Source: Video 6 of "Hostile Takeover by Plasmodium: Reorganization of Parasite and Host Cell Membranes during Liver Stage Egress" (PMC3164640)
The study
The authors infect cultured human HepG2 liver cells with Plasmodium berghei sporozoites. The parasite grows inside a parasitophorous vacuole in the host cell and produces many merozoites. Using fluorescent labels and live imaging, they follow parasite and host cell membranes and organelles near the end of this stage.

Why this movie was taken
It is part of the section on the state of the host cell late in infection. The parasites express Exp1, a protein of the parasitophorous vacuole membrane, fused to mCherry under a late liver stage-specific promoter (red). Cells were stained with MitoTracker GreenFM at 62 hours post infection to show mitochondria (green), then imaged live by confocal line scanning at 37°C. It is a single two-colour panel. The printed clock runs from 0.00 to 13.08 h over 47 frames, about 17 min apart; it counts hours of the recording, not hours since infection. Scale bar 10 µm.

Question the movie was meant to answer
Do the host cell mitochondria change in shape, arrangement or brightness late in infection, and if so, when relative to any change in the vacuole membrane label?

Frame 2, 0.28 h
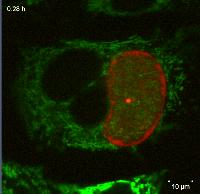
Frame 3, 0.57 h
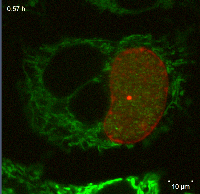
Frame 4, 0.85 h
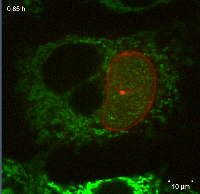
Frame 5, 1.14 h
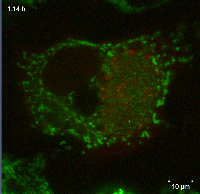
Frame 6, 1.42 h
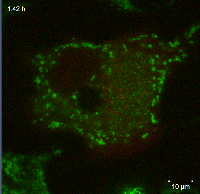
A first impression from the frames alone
MCherry reaches the host cytoplasm while the Exp1 rim still looks closed. Seen: there is no mCherry outside the parasite at 0.57 h. At 0.85 h a faint haze fills the host cytoplasm although a thin rim still surrounds the parasite. The rim is in patches by 1.14 h. My earlier measurement found that signal lost from the parasite outline roughly matched the gain outside. Inference: the PVM may pass through a permeable stage before it breaks, or mCherry may be cut from Exp1 on the host-facing side while the barrier is still sealed. These mean different things: a leak would release vacuole contents into the host, whereas cleavage would not. A small tear outside this optical plane is a third reading. One plane and 17 min spacing cannot separate them.

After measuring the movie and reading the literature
Malaria vacuole shrinks as its label leaks out
In both liver cells filmed with a red label on the malaria vacuole membrane, red appears in the host cell fluid in the same frame in which the vacuole abruptly shrinks by about a fifth to a quarter; in one cell the outline still looks closed in that slice, in the other it is already open on one side.

Whether the S6 vacuole was open above or below the imaged slice cannot be tested, nor can cleavage of the label. What is seen is firm. Between 0.57 and 0.85 h red rises in distant host cytoplasm from 10.2 to 16.2, spares a dark void touching the parasite, and is not bleed-through, while the ring has no gap of about 1 um in that plane. The first reader's observation is confirmed in its one cell.

The same interval holds a second event. The parasite outline shrinks by 20-28%, and the neighbour's steady sharpness argues against a focal jump. S1 shrinks by 21-24% in its own first-haze frame and S2 by 21-28% in one 6.6 min step. So shrinkage coincides with first release in 2 of 2 cells with the membrane label, and is seen in 3 of 3 vacuoles measured. Its cause, for example loss of fluid through an opening, is untested.

S1 bears on the meaning. In its first-haze frame the ring is a crescent, open on one side, and host GFP inside the vacuole rises on left, middle and right, more so after a crosstalk correction. The simplest reading of S6 is a similar vacuole cut through a plane that misses the opening. This rests on one other cell. Two measurements are against it: the raw GFP rise is smallest on the open side, and green texture between merozoites hardly changes until the next frame. A membrane-wide permeable stage shorter than 17 min therefore remains possible, and cleavage behind a sealed barrier is less likely but not excluded in S6.

The label probably does become soluble. In S1 total red is roughly conserved and the nucleus fills over about an hour. The paper's Fig 2D shows endogenous Exp1 in patches after breakdown, unlike the even mCherry in Fig 3C. Since the C-terminus is favoured to face the host, spread of mCherry need not measure leakage of vacuole contents. S6 frame 5 is weak evidence here because the scene changes.

The paper prints the S1 frame in Fig 3C and reports breakdown, but Fig 6A omits 0.85 h and Fig 7 draws vacuole proteins in the cytoplasm after breakdown. The nearest paper opened shows rounding, then single-site rupture, in blood stages. This is a liver-stage case of a known kind. Z-stacks each minute with a lumen marker, and a blot for free mCherry, would settle the order.

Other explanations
1. Surface-wide permeable stage before any tear (about 20%). For: S6 ring complete in plane, haze fairly even round it; in S1, GFP rises along the rimmed side too. Against: S1 already has a gap at first haze. A stage shorter than 17 min is untested.
2. Host-side cleavage with the barrier still sealed (about 15%). For: Exp1's C-terminus is favoured to face the host and mCherry is drawn at that end; label becomes soluble. Against: open rim and GFP entry in the S1 first-haze frame, 1 of 1; shrinkage is not predicted. Not tested in the S6 cell.
3. Artefact: glow, bleed-through, gain or focus (under 5% for the haze). Against: checks.

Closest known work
Nearest opened: PMC13183284 (passages). P. falciparum blood stage, EXP2-mRuby3: vacuole rounds, then ruptures at a single site that expands. Same: one-sided opening as in S1. Different: species, stage, seconds-scale imaging.
PMC3164640 (source, opened): same label and breakdown; no account of the shrinkage.
PMC4364735 (opened): liver-stage host GFP influx as rupture assay.
PMC5388802 (opened): E64 leaves the liver-stage membrane incompletely ruptured.
PMC6771729 (opened): EXP1 C-terminus favoured on the host side.
PMC12977625 (opened): cites failed liver-stage rupture without SUB1.
PMC5380091 (not openable): title says poration precedes rupture in blood stages; a lead only.
Left as new: shrinkage in the same interval as first label release (2 of 2 labelled cells), and the contrast of diffuse mCherry with patchy Exp1. My search was limited.

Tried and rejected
Rejected for the haze: parasite glow, MitoTracker bleed-through, gain change, focal jump at frame 4 (neighbour unchanged). Searched, not found: an in-plane gap in the S6 rim and a local haze hot spot; the S1 angular profile, a similar measure, does find a gap. Corrected: my first S1 shrinkage (-29%) used a window that the void overran; a tighter window gives 21-24%, partly recovering in frame 7. Withdrawn: S6 frame 5 totals and void filling as strong evidence, because the scene changes there. Not testable here: z-stack, faster sampling, lumen marker, blot. S2 shrinkage holds at four thresholds, and its merozoites become separable afterwards (texture 17.6 to 33.4).

